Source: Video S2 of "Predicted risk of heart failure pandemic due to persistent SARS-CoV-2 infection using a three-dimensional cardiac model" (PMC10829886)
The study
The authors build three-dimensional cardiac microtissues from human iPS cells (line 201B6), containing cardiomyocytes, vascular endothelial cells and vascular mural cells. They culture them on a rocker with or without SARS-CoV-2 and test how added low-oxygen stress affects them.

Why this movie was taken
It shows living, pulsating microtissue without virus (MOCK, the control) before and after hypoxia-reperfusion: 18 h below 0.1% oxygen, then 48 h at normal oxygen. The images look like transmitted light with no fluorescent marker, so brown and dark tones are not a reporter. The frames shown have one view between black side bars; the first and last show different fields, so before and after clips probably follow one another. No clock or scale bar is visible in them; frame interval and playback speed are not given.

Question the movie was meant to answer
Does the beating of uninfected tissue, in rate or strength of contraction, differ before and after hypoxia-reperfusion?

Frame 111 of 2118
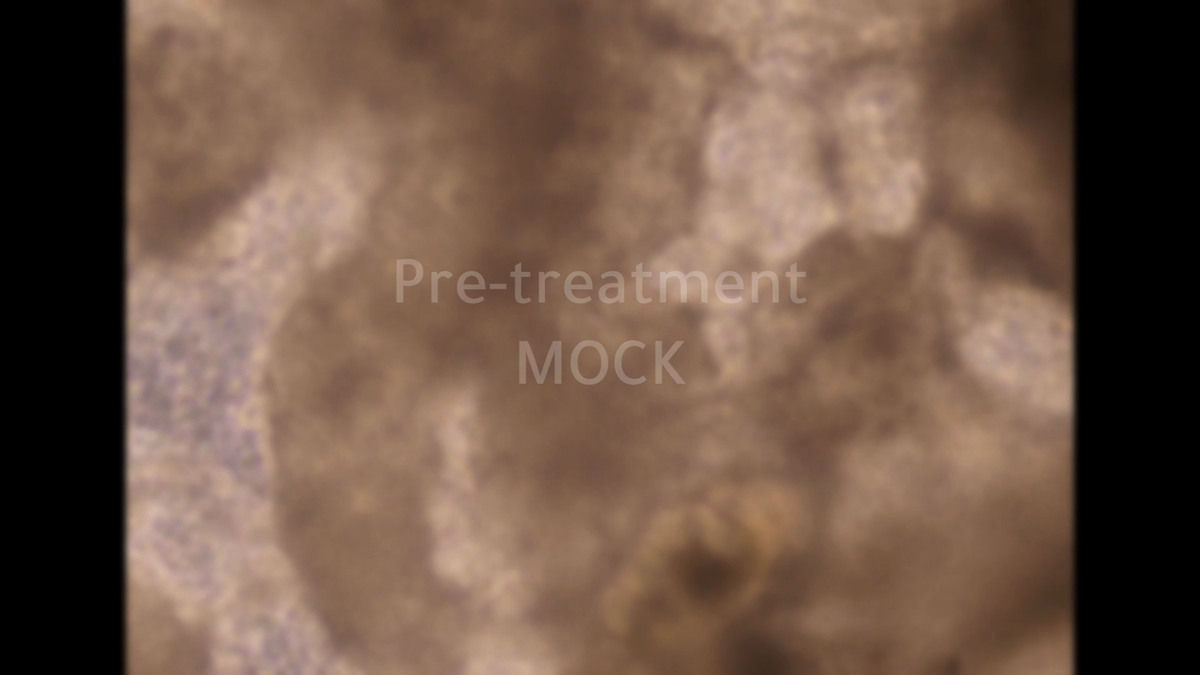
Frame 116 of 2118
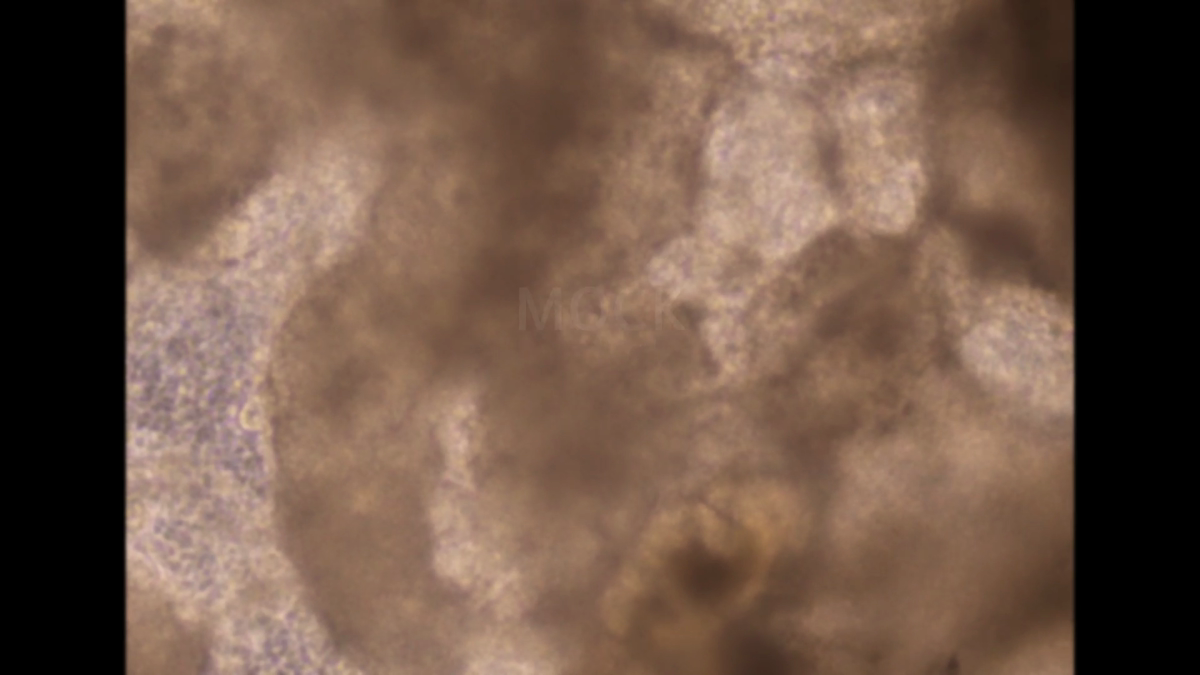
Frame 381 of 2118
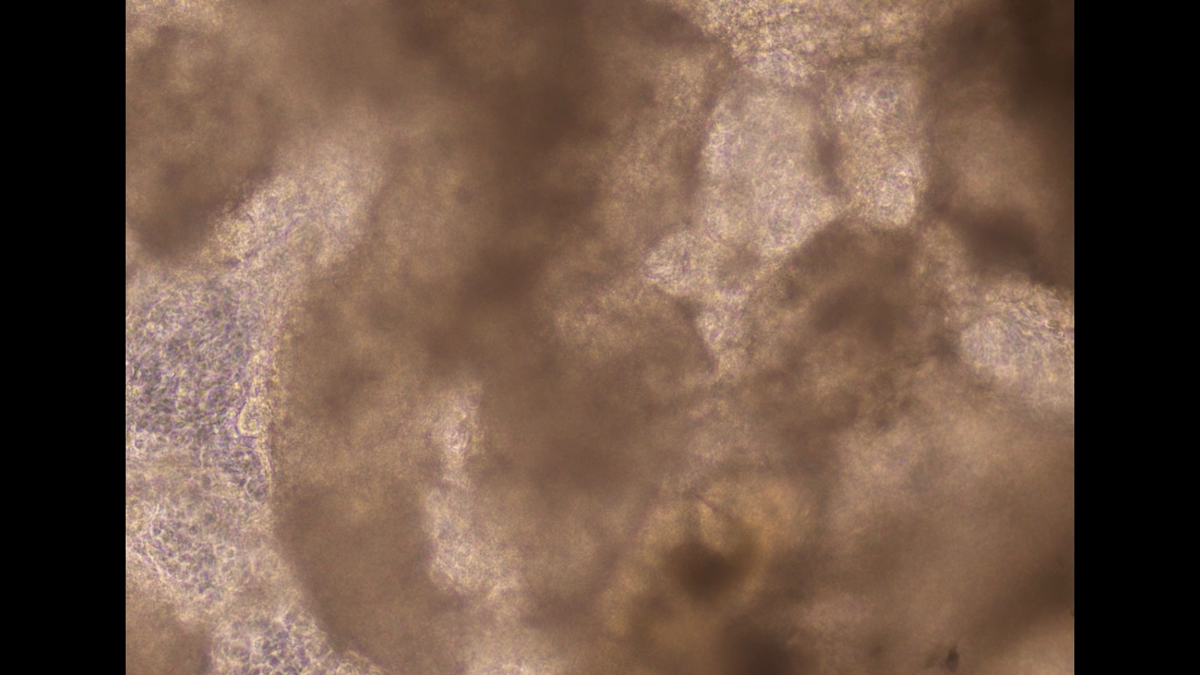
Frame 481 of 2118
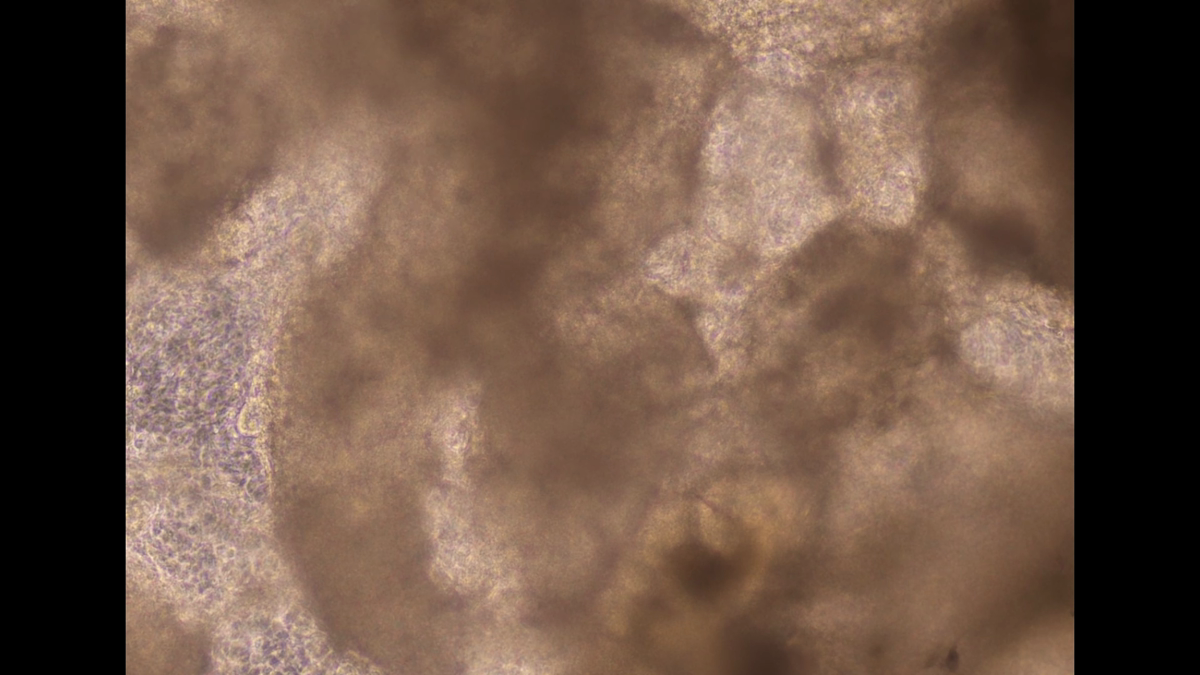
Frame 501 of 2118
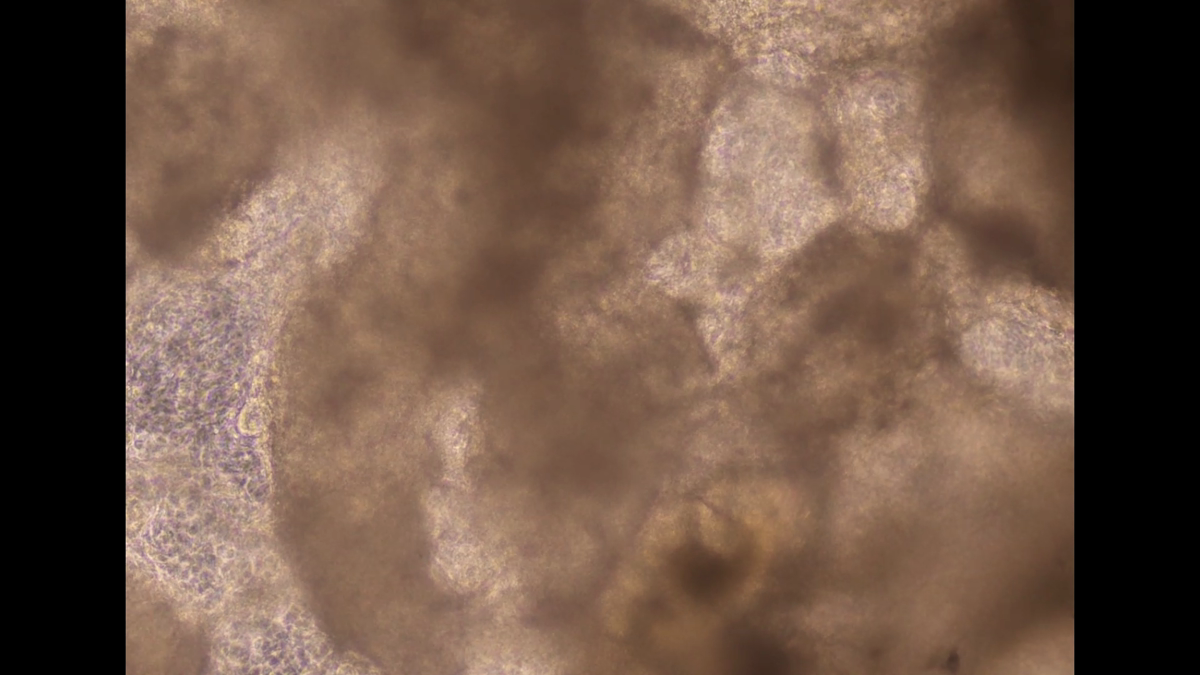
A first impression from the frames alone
Order of contraction changes from beat to beat, yet no region is seen to beat without the others. Seen across four beats: the mosaic leads (probably near 113, clearly near 837), is nearly simultaneous (near 493) and trails (near 1097). Each time both regions join, and neither is noted firing alone during pauses of more than 200 frames. Freely independent oscillators should sometimes fire alone. Inference: several sites compete to start the beat within one coupled network, or an out-of-view pacemaker reaches the field by different routes. Stretch from the first group could also trigger the second (mechano-electrical feedback), which would give variable but nearly obligatory coupling.

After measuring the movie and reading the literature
Which tissue patch leads varies between heartbeats
In one field of untreated lab-grown human heart tissue, the left part moved well before the right in one clear beat (probably two of four), together with it in another and just after it in the last, and neither part was ever seen to beat without the other.

First, what cannot be shown: no voltage or calcium signal, no wider view, no drug test, and four beats of one field. The cause of any change in order is therefore untested.

What is seen is modest but real. In the beat near 830 the left cobblestone area moves from 813-817, while the right half stays still until 829. Near 485 the two cannot be separated. Near 1090 the right moves first; two successive samples agree, but interpolation puts the lead at only 2.5-2.8 frames, under one sampling step. The first beat also looks left-first, but the title is fading. So left leads in one clear and one probable beat of four, right in one by a small margin. Both areas join in 4 of 4 beats. In the pauses, no frame had more than 2 of 88 tiles above threshold, against 30 during the left-only lead, so a comparable solo beat would have been detected.

Several results limit the claim. Most of the field keeps stable timing: the median tile scatter (0.70) equals that of the other clips (0.73, 0.65). The change is mainly at the left edge. An earlier argument from low map correlation is dropped, because two near-simultaneous beats give little order to correlate. In other clips the sign of the left-right lag holds: 12 of 12 after reperfusion, 5 of 5 and 7 of 7 in infected tissue, 4 of 4 scored in S1. But lag size after reperfusion ranges from -2.8 to -10.3 at the lower threshold, so variable delay is not unique to the baseline. Fields differ, so nothing follows about treatment or virus.

The best reading, at about even odds, is several loosely linked patches, more than one able to start a beat. A corner patch in infected tissue that follows by 16-20 frames in all seven beats shows that long paired delays occur here. A pacemaker beyond the left edge is a strong rival, since the early motion reaches the frame border. Motion order may also depart from electrical order, as reported in human iPS sheets.

The source paper reports rate and motion amplitude but no regional timing in Figures 1-3 or the supplement legends. Switching of the beat's origin is known in mouse cultures and rat monolayers. What remains is one small example in 3D human microtissue, with interest mainly as a caution for whole-field motion measures (inference).

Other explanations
(a) One pacemaker outside the view, reaching the field by variable routes or delay (about 25%). For: left motion starts at the frame edge and neither part fires alone. Against: nothing decisive.
(b) Fixed electrical order, variable mechanical order (about 15%). For: human iPS sheets contract from several sites, not in order of excitation (PMC7511828, opened); beats 2 and 4 differ little. Against: a 12-16-frame left-only phase in beat 3.
(c) Stretch from the first patch triggers the second (about 5%). For: would give near-obligatory pairing. Against: beat 2 has no resolvable lag. Untested.
(d) Independent oscillators coinciding (about 4%). For: only 4 beats, and oscillators of similar rate stay aligned. Against: intervals shorten together and 0 solo beats.
(e) Artefact (about 1%). Beat 1 is affected by the title; beats 2-4 are not.

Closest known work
Nearest: PMC9541716 (opened, passages): in murine ventricular cultures without stretch, activity began at the edge and its origin switched frequently; blebbistatin reduced spatial complexity, streptomycin had no manifest effect. Same: leading site changes between beats. Differs: electrical maps, mouse, 2D. Left as new: only one example of variable mechanical order in a 3D human iPS microtissue, 4 beats.
PMC4452796 (opened, passages): rat monolayers, 1.3 initiation sites on glass, 2.8 on PDMS in 30 s, with pauses. Same: changing sites. Differs: rat, calcium.
PMC7511828 (opened, passages): human iPS sheets, contraction from several sites, not in excitation order. Same: human cells, motion vectors. Differs: no beat-to-beat flip in passages read.
PMC3123623 (opened, passages): cardiomyocytes joined by fibroblasts synchronise with delays up to 11 ms and sometimes lose synchrony. Differs: cell pairs.
PMC7645446 (opened, passages): related microtissue; no regional order in passages read.
PMC8178324, PMC5684290: abstract openings only.

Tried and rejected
My first draft leaned on low correlation of onset maps here (-0.41 to 0.22) against 0.79 and 0.95 elsewhere. With 3 beats, two of them nearly simultaneous, low correlation is expected from noise, and tile SD is the same across clips; I no longer use it as evidence that the whole field is unstable. Phase correlation failed on an argument; the onset script crashed and was rerun. Decomposition (92.5, 3.0, 2.1%) did not separate two sources. Tracking through the title text gives false offsets. Motion at frames 5-17 matches the title blur, not counted as a beat. Small bumps in pauses are equal left and right, so not local beats. S1 beat detection was incomplete.

